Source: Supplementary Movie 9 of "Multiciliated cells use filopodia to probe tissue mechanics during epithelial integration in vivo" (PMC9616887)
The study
The authors film the skin of living Xenopus laevis embryos from early neurula stage (about stage 13), where multiciliated cell (MCC) precursors move from a deeper layer into the superficial layer of mucus-producing goblet cells. They combine imaging, perturbations and a theoretical model to study the mechanical interplay between the incoming cells and the tissue they join.

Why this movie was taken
It follows many goblet cells and MCCs together, in unperturbed tissue. Left panel: confocal fluorescence. Green is LifeAct-RFP (F-actin), expressed only in MCCs from the α-tubulin promoter; magenta is SF9-3xGFP, an intrabody for non-muscle myosin II that labels goblet cell junctions (colours are pseudo-colours). Right panel: segmentation of the same field, each tracked cell filled with its own arbitrary colour. The supplementary description gives left and right the other way round; the frames show this layout. The printed clock runs from 0 to 280 min, with 5 min between frames. Scale bar 20 µm.

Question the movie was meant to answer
Where among the goblet cells do MCCs enter the superficial layer, and how are the surrounding cells and junctions arranged over time?

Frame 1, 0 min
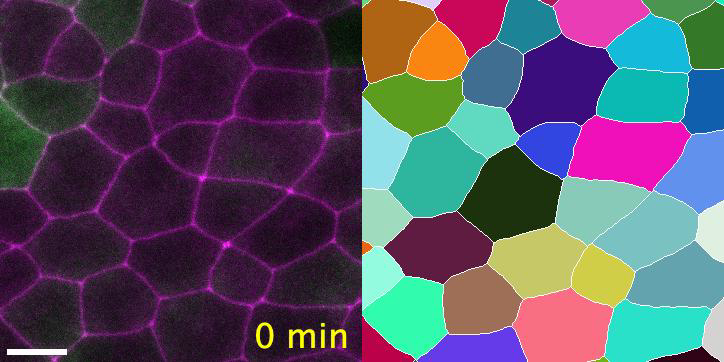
The superficial skin layer is a closed sheet of goblet cells, sealed and mechanically coupled at their apical junctions, with no MCC apical surface yet open among them. SF9-3xGFP outlines every boundary, showing myosin II along the junctions, where it can generate the tension that balances against neighbours. Cell areas and side numbers vary widely, as expected in a tissue that is still rearranging and dividing.

MCC precursors are born in the layer below. From other work, they move up, probe goblet cell junctions with actin-rich protrusions, insert at vertices, and then expand an apical surface that will carry cilia. The tissue must therefore admit new cells without breaking its barrier, and the experiment asks which vertices let them in and how local geometry and tension shape that choice.

Most boundaries meet in threes, but several vertices in the middle of the field bring about four cells almost together, and myosin is concentrated there in bright spots. These could be junctions on the verge of neighbour exchange, or sites already being engaged from below; one frame cannot decide. LifeAct is only faint and diffuse, filling some goblet-sized outlines, probably leaky reporter expression or out-of-focus MCCs beneath, rather than an inserted cell's actin cortex.

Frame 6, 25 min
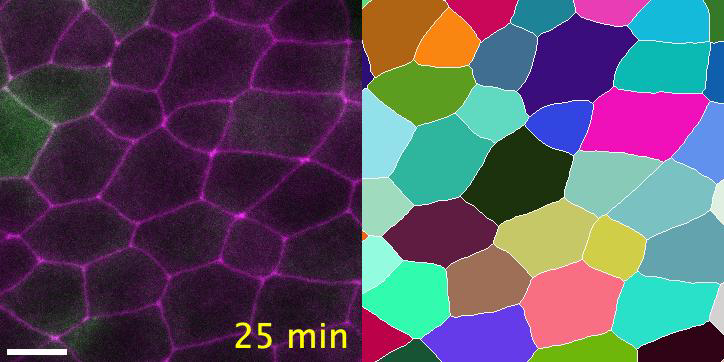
The goblet sheet deforms as a connected tissue while its cells keep their neighbours, and no MCC has opened an apical surface. Junctions across the field glide in roughly the same direction, but cells on the right travel about 13 µm and those on the far left only a few, so the sheet also stretches modestly along that axis and shears. The drift could be embryo growth or morphogenetic flow, or partly the embryo turning under the objective; the uneven displacement suggests some real tissue strain.

The myosin-rich, nearly fourfold vertices ride along intact, and no neighbour exchange is resolved at them over 25 min. Their persistence argues against brief fluctuations and fits slow, balanced tension or a site held from below, though no LifeAct focus marks an MCC there.

The diffuse LifeAct moves with particular goblet outlines and stops at their borders, which favours weak reporter expression in those cells over blurred MCCs beneath.

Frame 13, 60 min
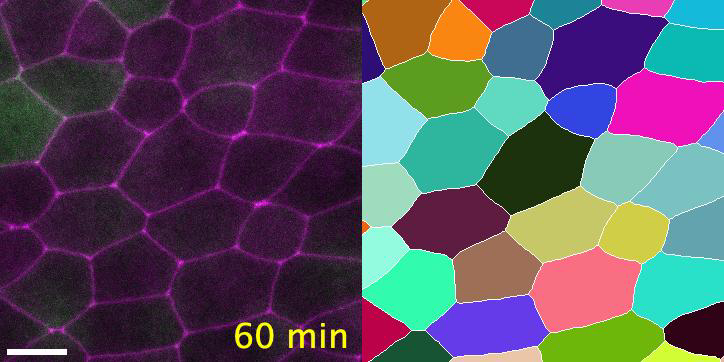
The goblet sheet keeps moving and shearing without exchanging neighbours, and no MCC opens an apical surface. The central and right-hand cells travel about 7-10 µm in 35 min, against about 4-5 µm for those on the left, so the flow is slower than before but still uneven, consistent with continued modest strain.

The short junctions at the nearly fourfold vertices lie roughly along the stretch and begin to lengthen, from about 2.5 to 4 µm each, without forming new contacts. SF9-3xGFP now marks myosin II there as paired bright spots, notably below the small cell in the upper middle, whose outline becomes rounder. A central junction lying across the stretch slowly shortens instead, from about 6.5 µm at the start to 5 µm. Tissue strain probably drives both changes, and no entry is seen.

The earlier reading of diffuse LifeAct as expression in the goblet cells needs narrowing. Two left-hand outlines keep their signal, but fainter patches leave the large cell right of that small cell and the lower left, while a faint haze appears around the small cell and its upper neighbour. This fits out-of-focus MCC precursors moving beneath the sheet, although signal this weak could also reflect focus changes.

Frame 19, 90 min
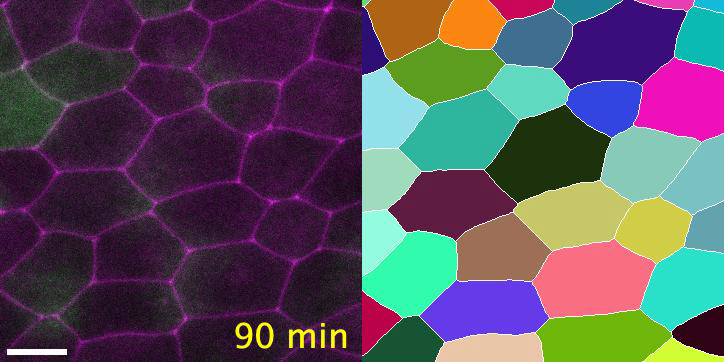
The goblet sheet now relaxes two of its nearly fourfold vertices without exchanging neighbours or admitting an MCC. The short junction beneath the small upper-middle cell grows from roughly 4 to 8 µm, and the one above the small round cell at lower right from about 4 to 9 µm. Their paired myosin spots separate into distinct three-way vertices, so the tension that kept these junctions short has probably given way to the tissue's stretch. This weakens their case as imminent entry sites.

Right-hand cells still travel mainly along the stretch axis, while lower-left cells move mostly across it, toward the upper cells. Several central cells widen and flatten, consistent with modest convergence and extension. The central junction lying across the stretch shortens further, from about 5 to 3 µm, much of it before LifeAct is clear there, so tissue strain may have prepared this vertex.

LifeAct haze shifts between goblet borders, appearing from about 80 min at the small cell's upper corner and near the central and lower central junctions. This supports precursors moving beneath, perhaps probing, though no sharp actin focus or apical opening appears. The two persistently labelled left-hand goblet outlines still suggest leaky expression.

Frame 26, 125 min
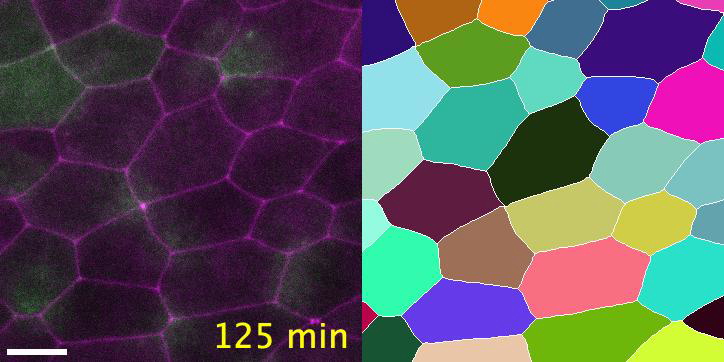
The goblet sheet now draws one vertex into a fourfold meeting point, and LifeAct gathers there, making it the strongest candidate so far for MCC entry. In the centre, the short junction among four goblet cells shrinks from about 3 µm until, by about 110-120 min, no edge can be resolved. Myosin concentrates into a single bright spot, while LifeAct haze, faint there since about 80-90 min, builds on both sides. An MCC precursor is probably gripping the vertex from below, but it cannot be the whole cause, because this junction had already lost more than half its length before LifeAct arrived; goblet tension and tissue strain could finish the collapse. No stable new contact has formed across it.

Precursors seem to probe elsewhere too: LifeAct brightens at the upper corner of the small upper-middle cell, with a brief sharp focus farther up, and near the lower-left vertex. These patches cross goblet borders, supporting cells beneath. No apical surface opens.

The two relaxed junctions keep lengthening, to roughly 12-13 µm, and no LifeAct gathers there, which further weakens their case as entry sites.

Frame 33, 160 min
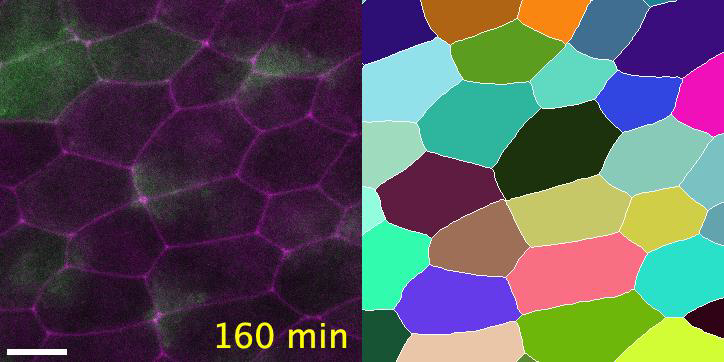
The MCC precursors now appear to be working several vertices at once, while the goblet sheet stays sealed and no apical surface opens. At the central fourfold vertex, the four goblet cells have stayed nearly pinned together. Myosin stays bright there, and the only contact across it, about 2 µm around 140-155 min, is gone by 160 min, while LifeAct strengthens into a fan beside it. This prolonged stall fits a precursor gripping from below better than a passing neighbour exchange.

Beside the small upper-middle cell, LifeAct changes from a compact patch into a wedge stretched along the junction toward the next vertex, and the goblet edge running up from that corner shortens from about 7 to 3 µm. Around 140 min, a thin extension also follows the upper border of the small cell's left-hand neighbour to that neighbour's other upper vertex. There a goblet junction of about 4 µm collapses to a myosin-rich fourfold point by about 150 min, having already halved before the extension appeared. The precursor may be exploring several vertices, but tissue strain probably closes this edge, since it lies across the stretch. LifeAct also builds at the lower central vertex.

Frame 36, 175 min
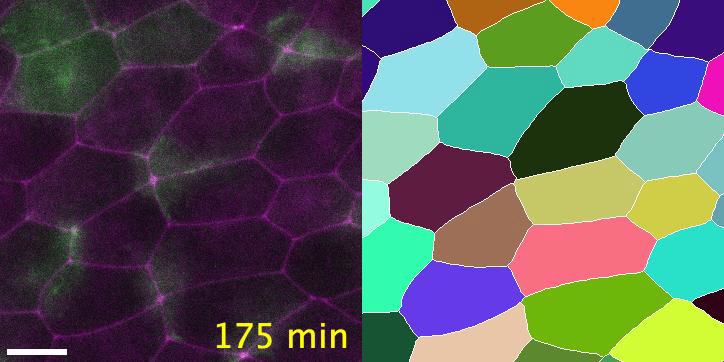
The MCC precursors now anchor along several goblet junctions around each vertex they hold, but none has opened an apical surface. At the central near-fourfold vertex, LifeAct changes from a one-sided fan to arms along several of the junctions that meet there, as expected of a cell gripping the junctions from below. The goblet edge running up from this vertex shortens steadily, from about 11 to 8 µm, while myosin stays concentrated at the vertex. The precursor is probably reeling in neighbouring vertices, although goblet myosin and tissue strain could contribute.

At the corner shared by the small upper-middle cell and its left-hand neighbour, a remaining edge of about 3 µm collapses to a fourfold point inside a star of LifeAct. By contrast, the fourfold point at that neighbour's other upper vertex, where LifeAct is sparse, resolves into the sheet's first clear goblet neighbour exchange. The old edge lay across the stretch; the new, myosin-rich edge lies along it and reaches about 4 µm. Vertices rich in LifeAct stay pinned while this one passes through, which suggests that a precursor holds the point closed.

At lower left, LifeAct sharpens along a goblet junction and its upper vertex by 175 min, suggesting another precursor engaging from below.

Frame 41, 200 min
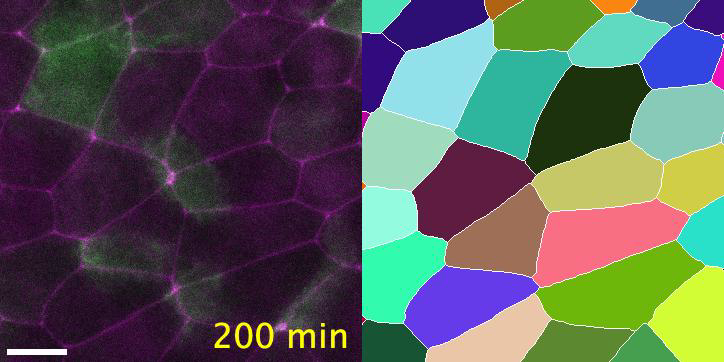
The MCC precursors keep pulling vertices together while their bodies gather beneath single goblet cells, and no apical surface has opened clearly. At the lower central vertex, the short side of the four-goblet contact shrinks steadily from about 11 to 4 µm, with myosin concentrated at its lower end and LifeAct compacting just beyond it. This repeats the central site, where the edge running up falls further to about 5-6 µm. Local precursor traction probably helps both collapses, but tissue strain contributes: the goblet exchange near the upper-middle cells, with little LifeAct, extends its new contact from about 4 to 8 µm over the same time.

At the central vertex, LifeAct changes from thin arms to a rounded body under the right-hand goblet cell, and myosin thickens into a two-lobed cluster about 3 µm long. That may be an early opening, or a short edge re-forming, which is how the segmentation draws it.

The lower-left precursor crosses beneath the goblet junction around 185-190 min, then stretches along the next border, strongly supporting a cell below the sheet. At lower right, LifeAct appears along another junction that ends at a myosin-rich vertex, probably a further precursor. Four goblet cells come within about 3-5 µm of each other there.

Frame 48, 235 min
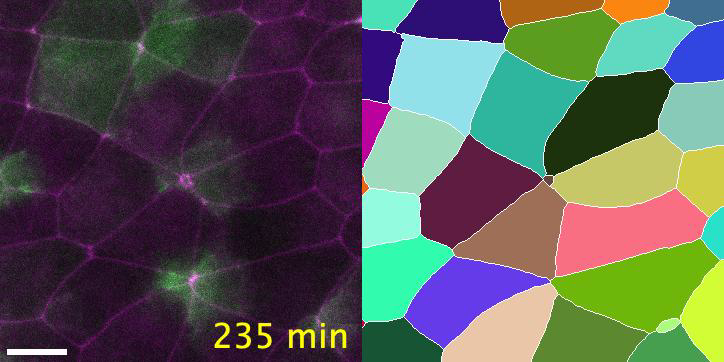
The goblet sheet now admits its first MCCs. At the central vertex, the edge running up finishes collapsing, gathering five goblet cells around one point, and by 220 min a small apical domain is segmented inside it. Junctional myosin changes from a cluster to a tiny ring with a darker centre, framed by LifeAct, so the elongated cluster at 200 min was probably an early opening. The domain fluctuates around 3-5 µm through 235 min, perhaps because outward actin pushing is balanced by goblet tension.

A second domain, segmented at lower right by 220 min, lengthens to about 8 µm along the goblet border. It touches three cells, with a fourth only about 3 µm farther along that border, so entry need not require a full rosette.

The lower-left precursor's LifeAct shifts toward the lower central vertex, where LifeAct was already present, and a star forms as five goblet cells converge with a sixth about 4-6 µm away. No new cell is segmented there. LifeAct also concentrates at the upper vertex, as a nearby edge shortens from about 9 to 3 µm, and appears sharply at the left margin.

Goblet cells also rearrange without MCCs: the lower-left edge the precursor left keeps shrinking, from about 7 to 2 µm, and four cells right of the upper vertex swap neighbours around 230 min.

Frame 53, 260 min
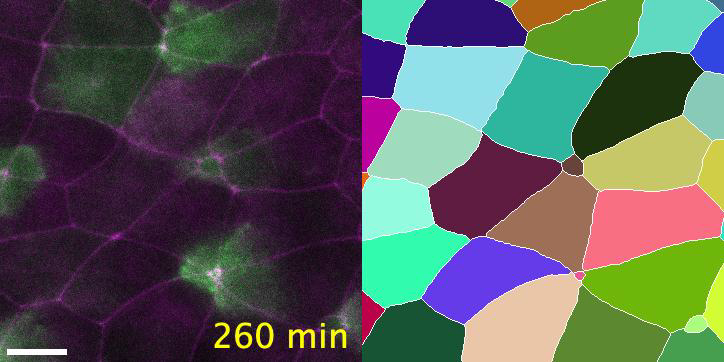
The central MCC now wins more room in the sheet. Its apical domain stays near 3-5 µm until about 240 min, then widens in steps to roughly 7 µm by 260 min and becomes a rounded polygon among the five goblet cells gathered there. LifeAct fills the domain inside a beaded myosin rim, consistent with MCC actin pushing outward against tensed goblet junctions; in other work on these cells, an apical actin network generates the planar pushing force (PMC12274442). The earlier stall has therefore given way, whether through stronger pushing or easing goblet tension.

At the lower central rosette, LifeAct strengthens into broad arms, sharpest along the downward junction around 245-250 min. A domain of about 3-4 µm is segmented only at 260 min, where five or six goblet cells meet.

The lower-right MCC broadens from about 4 to 6 µm without lengthening further, still among three cells. At the upper vertex, the nearby goblet edge finishes collapsing by about 255 min, leaving four cells at one myosin-bright point; LifeAct gathers beneath the right-hand cell, but no domain opens.

Away from LifeAct, the shrinking lower-left edge closes at about 245 min and is replaced by a new contact of about 5 µm between the other two goblet cells, a neighbour exchange without entry.

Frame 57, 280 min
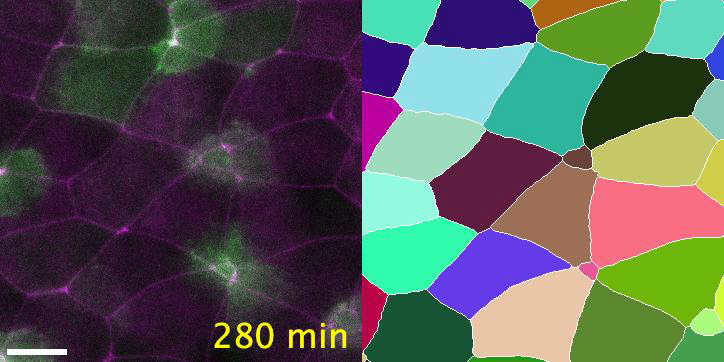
The inserted MCCs keep enlarging their apical domains, but unevenly. The central domain widens gradually, from about 7 to 9 µm, while LifeAct spreads into a broad halo beneath neighbouring goblet cells. Its body is therefore wider than its exposed apex. The goblet edge at its lower right shortens from about 7 to 3-4 µm, bringing a possible sixth neighbour close.

The lower rosette MCC reaches about 5-6 µm at 265 min, returns to 4 µm, then reads about 6 µm at 280 min. This could be pushing against resisting goblet junctions, or uncertain segmentation of a tiny domain. The lower-right MCC grows to about 10 by 9 µm, leaving only a short edge, 3 µm or less, between it and a fourth goblet cell.

At the upper vertex, LifeAct sharpens along a junction around bright myosin. Any new contact across this fourfold point stays under about 2 µm, so it looks pinned, but no opening is segmented. Elsewhere the two unheld exchanges persist, one new contact growing from about 8 to 13 µm. By the movie's end, two of three resolved entries lie in five- or six-cell rosettes and the third nearly touches four cells, suggesting high-order vertices favour entry without a full rosette being strictly required.

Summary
Goblet cells form a sealed sheet held by myosin-rich junctions, and MCC precursors must join from below without breaking it. Throughout, the sheet stretched modestly along one axis and narrowed across it. Junctions along the stretch lengthened, so two nearly fourfold vertices relaxed by 90 min; junctions across it shortened. One of these, in the centre, shrank from about 6.5 to 3 µm by 80-90 min, when LifeAct was first gathering there, and closed by 110-120 min. Further edges then collapsed beside LifeAct, drawing in five goblet cells. A similar rosette of five cells, with a sixth close by, formed below it. By 220 min small MCC apical domains were segmented at the central rosette and among three goblet cells at lower right; the lower rosette followed at 260 min. The central domain stayed near 3-5 µm until about 240 min, then reached about 9 µm, consistent with MCC actin pushing against goblet tension. Meanwhile three other fourfold points, with little LifeAct when they resolved, passed through as goblet neighbour exchanges, beginning about 160, 230 and 245 min. At 280 min other LifeAct-rich sites, including a fourfold upper vertex, had no segmented opening.

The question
Partly answered. The three resolved MCCs enter where goblet cells meet, not through a goblet cell's apical surface. Two emerge in five- or six-cell rosettes; the third is first seen along a border among three cells, with a fourth about 3 µm away, so high-order vertices seem favoured but a full rosette is not essential. The 0 and 90 min frames show that myosin-bright, nearly fourfold vertices can relax without entry, and the 160-200 min frames that a fourfold point can resolve into an exchange. The 160 min frame shows LifeAct at a pinned central vertex, 235 min the small central and lower-right domains, and 280 min all three. Three entries in one field cannot establish a statistical preference, and myosin intensity does not measure tension. Arrivals beneath the sheet are only blurred, so cause and order remain uncertain.

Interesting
First, MCCs may share the building of their rosettes with the tissue. The first central edge lost about half its length before LifeAct arrived, and edges lying across the stretch also collapsed where LifeAct was sparse. The later edges that made each rosette higher-order shortened with LifeAct beside them, and in a close-up companion movie a junction with LifeAct at both ends shortens from about 8 to 4 µm in 67 min. I am moderately confident that strain and traction both act. Blocking actin protrusions only in MCCs, while comparing edge orientations, would separate them.

Second, fourfold points with little LifeAct resolved into exchanges, whereas the central and upper points under dense LifeAct stayed nearly pinned. A precursor may stop an exchange from finishing, and so keep a vertex open for itself. At lower left, LifeAct left a junction by about 215 min, and that junction then closed and exchanged. Confidence is low to moderate from so few cases; removing single precursors by laser and watching whether their vertices resolve would test it.

Third, the central domain stalled at 3-5 µm for about 20 min, then grew, while the lower one fluctuated. A small opening may have to overcome goblet tension before it can expand. Confidence is low to moderate, because such sizes strain the segmentation; a myosin ring was already visible about 5-15 min before the domain was segmented. Relaxing goblet myosin locally with optogenetics should shorten the stall, and faster, sharper imaging would check it.

